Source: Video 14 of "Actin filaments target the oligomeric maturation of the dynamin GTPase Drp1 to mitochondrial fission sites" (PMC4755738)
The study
The authors follow Drp1, a GTPase involved in mitochondrial division, in live human U2OS cells, and use purified proteins to ask whether and how Drp1 and actin filaments affect each other.

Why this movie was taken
It belongs to the purified-protein part; there are no cells or mitochondria in the field. Rabbit skeletal muscle actin (1 μM, 20% TAMRA-labelled) was polymerized for 10 min in a glass flow chamber, then GFP-tagged human Drp1 purified from yeast (270 nM) was added. Imaging is by TIRF microscopy, which shows only material close to the glass, with both colours captured simultaneously every 1 s. Green is taken to be GFP-Drp1 and red TAMRA-actin, with yellow or orange where they overlap; the colours are inferred from the labels. Single panel, no printed clock. The caption gives 13 frames, played about fourfold faster than real time; the file repeats frames. The exact time after Drp1 addition is not given. Scale bar 2 μm.

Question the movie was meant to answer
How are GFP-Drp1 and actin filaments arranged relative to each other after mixing, and does the arrangement of the filaments change over time?

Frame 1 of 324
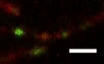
The system is two purified proteins, with no membrane or cell to organise them. Actin monomers assemble into polar filaments about 7 nm wide. Drp1 is a dynamin-family GTPase that, in cells, is recruited from the cytosol to mitochondria, oligomerises around the outer membrane and uses GTP hydrolysis to constrict it. Actin is known from other work to promote this division; the question here is whether Drp1 binds filaments directly and can link them together. Purified GFP-Drp1 is already mostly tetramers and larger oligomers in other work [PMC7479153], so one particle could carry several actin-binding sites.

At this moment Drp1 sits in discrete clusters rather than as an even coat. Actin forms faint, patchy filaments: one spans the field, and another below it ends in an elongated Drp1 patch nearly 1 μm long. Smaller Drp1 spots lie along the central filament, one overlapping actin strongly, which fits binding of oligomers at scattered sites. The brightest cluster also sits on the central filament: faint actin runs through it and out on both sides, and is locally brighter beneath it. Each spot is probably many molecules, though diffraction hides their number. The central and lower filaments are still about 1 μm apart, and a single frame cannot separate binding from chance overlap.

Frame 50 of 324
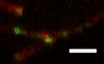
The lower filament's Drp1-bearing end has moved about 1 μm to the central filament, where Drp1 is well placed to bridge the two. With frames recorded 1 s apart, this took roughly 2 s: the patch first came up just beneath the actin-rich spot, then settled against it. The filament's other end, now visible, advances about 0.3 μm toward the central filament in the last second, so the filament is drifting and turning as a whole rather than bending about a fixed point. No motor is present, so diffusion of a loosely held filament is the likely drive. Drp1 oligomers with several actin-binding sites could then capture the chance encounter.

The patch also changes from diffuse and elongated to compact and brighter, probably because it is less mobile or nearer the glass; Drp1 recruitment is possible but not needed. Contact alone does not prove a crosslink; the test is whether it persists.

The other Drp1 spots on the central filament hold nearly the same positions, as expected of stable attachment. The brightest cluster stays in place but loses about a third of its Drp1 signal, through unbinding, lifting from the glass or bleaching.

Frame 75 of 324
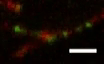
The two filaments stay joined for at least one more second (only about one recorded step separates these images), as expected if Drp1 holds them together, though still too brief to rule out a lingering chance contact. The Drp1 patch at the junction becomes dimmer and more spread out, while actin signal there broadens and overlaps it more. The lower filament's end is probably shifting or lying down against its partner, with the patch moving or tilting slightly away from the glass; loss of some Drp1 is also possible.

Farther along the central filament, away from the junction, one faint Drp1 spot brightens about fourfold in place. Actin at the same place brightens only about 1.5-fold, as does the neighbouring Drp1 spot about 0.8 μm away. The filament may therefore have dipped slightly toward the glass, but most of the gain is probably a preformed oligomer landing from solution, since subunit-by-subunit growth would be slower. The other Drp1 clusters keep their spacing, supporting stable attachment.

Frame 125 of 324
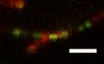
The two filaments go from touching at one point to lying side by side, the first sign of bundling. Over two recorded steps (roughly 2 s), the lower filament slides lengthwise: its trailing end moves about 1 μm toward the junction, and actin fills in along the central filament by about the same distance, as far as the next Drp1 spot. Its total length stays near 3.2 μm, so this is one filament moving along its partner rather than growth or folding. A faint Drp1 spot stays at its trailing end as it moves, which fits stable binding there. The compact, brighter junction patch and the next Drp1 spot both overlap actin, so Drp1 sits where it could link the pair at two sites.

Thermal motion with Drp1 capturing each new contact could drive this. Crosslinkers can also bias such motion: in other work, the non-motor crosslinker anillin slides filaments in the direction that lengthens their overlap [PMC8319318]. Drp1 may act similarly, which is a guess; a crowding agent, if present, could also help.

The brightest Drp1 cluster moves about 0.2 μm toward the lower filament, consistent with riding on actin.

The spot that brightened earlier stays bright for both steps, supporting an oligomer that landed and stayed. Its neighbour dims and recovers, so height changes also affect these signals.

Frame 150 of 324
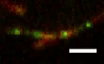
The lower filament slides farther along the central one, within about one recorded step (roughly 1 s). Its trailing end, with its faint Drp1 spot, moves another 0.5-0.6 μm toward the junction and swings to a shallower angle, while its leading actin advances about 0.4 μm, past the next Drp1 spot. The motion keeps the same direction as before, toward more overlap, which fits crosslinks biasing thermal sliding, though a few steps cannot exclude chance. Pairing is incomplete: near the junction, a fainter actin strand still runs just beneath the central filament.

The compact Drp1 patch at the junction loses more than half its signal, as the next Drp1 spot along becomes brighter. These lie about 0.9 μm apart, clearly more than the filament slid, and the patch had not moved while the filament slid in the preceding second. Riding along and merging therefore fits poorly; rearrangement among sites, separate unbinding and landing, or tilting of the pair relative to the glass is likelier. Drp1 between the brightest cluster and the junction also brightens. The junction patch was not the fixed crosslink I had suggested, so the pair must be held by other or exchanging contacts.

A third filament's end, overlapping some Drp1, drifts about 0.4 μm toward the central filament without touching it.

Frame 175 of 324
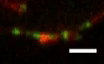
The trailing part of the lower filament now lies against the central one: within one recorded step (about 1 s) its splayed tail closes up, and the gap between the two disappears. Actin signal is concentrated in a bright patch about 0.6 μm long beside the junction Drp1 cluster, with a fainter strip continuing toward the next Drp1 spot. This looks like zippering, with Drp1 on either side probably holding the overlap.

Overlapping two filaments would add their signals, but the patch seems too bright for that alone; the tail has probably also settled closer to the glass, since actin is too stiff to fold up easily over this distance.

Pairing loosens at the leading end as it tightens at the tail. Beyond the next Drp1 spot, actin leaves the line of the central filament and spreads to one side as a haze, with a faint Drp1 spot about 0.6 μm off that line. The lower filament's leading end has probably swung free there, carrying Drp1 with it, so contacts at the newest end are still easily broken. The main Drp1 clusters hold their spacing, while the third filament's end, now with a distinct Drp1 spot, remains unpaired.

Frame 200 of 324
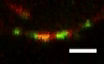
The paired filaments tighten into a narrower bundle within one recorded step (about 1 s), and Drp1 now lies within the overlap as well as at its ends. The actin-rich stretch loses its lower fringe, shifting about 0.2 μm toward the central filament's line, and overlaps Drp1 much more strongly. This fits Drp1 drawing the last loose part of the tail into register, although diffraction hides the true filament spacing.

Drp1 at the next site along more than doubles and extends about 0.4 μm toward the junction, as the faint Drp1 spot between them disappears. That spot may have slid along and merged, but it was too dim to supply the gain. Actin at the same site rises only about 1.4-fold, so settling closer to the glass explains part of the change and Drp1 binding from solution probably supplies much of the rest. Actin links the two Drp1-rich sites and reaches just past the second; beyond it, a faint Drp1 spot still lies about 0.4 μm off the central filament's line, so the leading end is probably not yet fully paired.

The third filament's Drp1-bearing end swings about 0.6 μm closer, probably by thermal bending, but remains roughly 1 μm from the bundle and uncaptured.

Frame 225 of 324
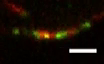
The bundle holds together for another recorded step (about 1 s), with no splayed tail reappearing, which supports Drp1 crosslinking over a passing contact. Within the actin-rich overlap, Drp1 goes from a spread-out signal to a compact spot about 0.3-0.4 μm across. Drp1 oligomers may be gathering where both filaments are in reach, or that part of the bundle may simply be lying closer to the glass.

Drp1 at the next site, about 0.9 μm along, keeps its bright core while its far half dims. About two-thirds of the last gain remains, so much of that Drp1 probably did bind and stay for at least this second. Just past this site, actin reappears over nearly 1 μm as a single narrow curve toward the next Drp1 spot. The lower filament's splayed leading end has probably fallen back against the central filament, which would extend the pairing again.

The third filament's end drifts slightly away and remains uncaptured, as expected of random thermal motion rather than a directed pull.

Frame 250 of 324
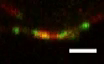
The bundle survives another recorded step (about 1 s) with its actin-rich overlap still closed, while the Drp1 on it rearranges. This suggests that many weak, exchangeable Drp1 contacts share the load, so the pair can stay joined as individual links shift. The compact Drp1 spot inside the overlap broadens to about 0.5 μm, toward the junction cluster, so the gathering I suggested did not last.

At the next site, Drp1's bright core dims and its peak now lies about 0.3 μm farther from the junction. The oligomers may have slid, but dimming of one part of an extended patch would look the same. Just beyond, actin loses its narrow curve and becomes a broad, faint haze mixed with Drp1, probably because this less constrained stretch is fluctuating or splaying. The Drp1 cluster farther along brightens in place, perhaps by settling toward the glass.

The third filament's Drp1-bearing end shifts about 0.4 μm but remains uncaptured: carrying Drp1 is not enough without a close encounter.

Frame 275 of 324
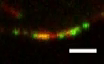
The loose stretch beyond the next Drp1 site becomes an ordered part of the bundle within one recorded step (about 1 s). Its broad haze of actin and Drp1 gives way to a narrow curve, with actin leading into a bright Drp1 patch about 0.7-0.8 μm long that nearly reaches the cluster farther along. Such quick recovery makes thermal fluctuation of a loose end a better explanation for the haze than lasting splaying. Actin here is now about four times as bright as the central filament alone was in the same place, so a second filament probably lies along it, even if settling toward the glass adds to the signal. This fits the lower filament's leading end being captured: the bright actin path is about 3.2 μm long, close to that filament's length before it paired. Drp1 on the stretch rises about 2.7-fold while actin rises 1.5-fold, so oligomers probably also bound as it closed.

The original overlap stays closed and straightens as the junction cluster moves about 0.15 μm into line with it. Drp1 now spreads along at least 0.8 μm of the overlap, consistent with several distributed crosslinks. The third filament remains uncaptured.

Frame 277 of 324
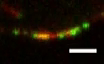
The bundle shows no change here: actin and Drp1 keep the same arrangement at every site, and the third filament remains uncaptured. The file repeats each recorded image, and this is the same one shown again, so the stillness adds no evidence that the crosslinks are stable or that thermal motion has stopped.

The arrangement itself does show that Drp1 is not a continuous coat. Between the Drp1-rich overlap and the next Drp1 site lies about 0.5 μm of actin with little Drp1 signal. Actin in this gap is about three times as bright as the central filament was there before pairing, so both filaments probably run through it, although changes in height prevent an exact count. They are probably held by the Drp1 on either side, since actin is stiff enough to stay aligned over such a short span.

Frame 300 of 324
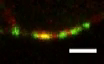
The third filament finally reaches the central one, apparently repeating the encounter that began the first pairing. Within one recorded step (about 1 s), its Drp1-bearing end swings about 1 μm and meets a Drp1 spot already on the central filament, about 1.4 μm from the junction cluster. The two Drp1 signals become one larger, brighter patch, and the third filament's actin now points into it. Thermal bending probably made the contact, with Drp1 on both filaments well placed to hold it. The incoming Drp1 was dim, so settling toward the glass or added oligomers may account for some of the gain. By frame count this is the last recorded image, so whether the contact lasts or zippers shut cannot be tested.

The original overlap stays closed with strong Drp1 coincidence, and the next Drp1 site brightens again. Its earlier fading therefore need not have been lasting Drp1 loss. Drp1-mediated bundling remains the best explanation, although no Drp1-free control appears here.

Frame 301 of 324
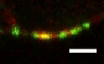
The protein arrangement shows no change: the third filament still meets the Drp1 patch, and the original overlap remains closed. This is the same recorded image repeated, so it neither shows that the new contact lasts nor adds evidence that the older crosslinks are stable.

The new contact does lie on the central filament. Between the third filament's Drp1 patch and the junction cluster, about 1.5 μm away, actin is faint but continuous, roughly three-quarters as bright as the lone filament beyond the bundle's other end and well above background. What remains unseen is pairing: the third filament meets its partner at a steep angle and at one point, with no actin lying alongside, much as the lower filament did when it first touched. Drp1 in the merged patch is about twice the sum of the two spots before contact, so Drp1 may have been added, or the junction may have settled closer to the glass. Only the original overlap combines strong actin and Drp1 signals after a visible approach, sliding and closure, making it the best evidence here for Drp1-mediated bundling.

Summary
Purified Drp1 binds actin in discrete clusters, and oligomers with several actin-binding sites could link filaments that meet by chance. The file holds 13 images 1 s apart. The lower filament's Drp1-bearing end begins about 1 μm from the central filament (0 s) and reaches it by 2 s. From 3 to 6 s the lower filament slides lengthwise along its partner by about 1.5 μm, keeping a length near 3.2 μm. Its tail closes by 7 s, while its leading end swings loose and returns (7-10 s) and lies down by 11 s. The bright actin path is then 3.2-3.4 μm long, so nearly the whole filament is probably paired. The visible Drp1 along it rearranges each second. A third filament's Drp1-bearing end wanders nearby until 12 s, then meets a Drp1 cluster on the central filament.

No membrane or motor is present. Thermal motion probably brings filaments together, many weak Drp1 contacts probably make separation less likely, and crosslinks may bias sliding toward more overlap, as shown for anillin [PMC8319318]. Actin dipping toward the glass explains some brightness changes. Whether GTP matters cannot be judged here.

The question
The movie answers partly. Arrangement is fairly clear: Drp1 lies in patches along actin rather than as an even coat (frames 1, 125, 275). The filaments do rearrange: two separate filaments (frame 1) meet (50), slide into alignment (125-150), close at the tail (175) and stay together (200-301), with Drp1 at the contacts. This supports Drp1-mediated bundling. In a companion recording at 2 μM Drp1, other filaments also meet and align, over tens of seconds, and the yeast dynamin Vps1 bundles actin in other work [PMC4386032].

Cause is less secure. There is one clear pairing, no Drp1-free control, only about five seconds of closed overlap, and signal too blurred to count filaments exactly. The third filament's contact (300-301) comes too late to test its persistence.

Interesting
1. *Drp1 builds up on the paired stretch (frames 1, 200, 275).* Between 0 and 11 s its signal there rises about sevenfold, partly carried in by the lower filament, while actin triples. Over the same time the lone stretch holding the initially brightest cluster loses about half its Drp1, and the lone far end stays nearly bare. Paired filaments may offer Drp1 more binding sites, so that bundling favours further recruitment. Moderate confidence: one Drp1 spot just beyond the pairing also rises several-fold, height changes contribute, and the ratio in the oldest overlap is almost flat from 8 to 11 s. Test: measure raw Drp1/actin ratios on single and paired filaments over many events.

2. *Drp1 sits at visible filament ends (frames 1, 50, 150, 175, 200).* The lower filament carries it at its leading end and a fainter spot at its trailing end, and the third filament carries it too. Drp1 may prefer ends, where it could also affect subunit exchange. Low confidence, with two filaments and ends that may simply leave the illuminated layer. Test: mark filament polarity, map Drp1 positions and measure elongation.

3. *The lower filament slides without a motor, each step adding overlap (frames 75-150).* Its unchanged length and the final bright path argue against severing or lifting away. Drp1 may pull filaments into register as anillin does, or chance sliding may be caught by new contacts. Moderate confidence in sliding, low in the cause. Test: label the two filaments with different dyes and measure sliding direction and speed at several Drp1 concentrations.

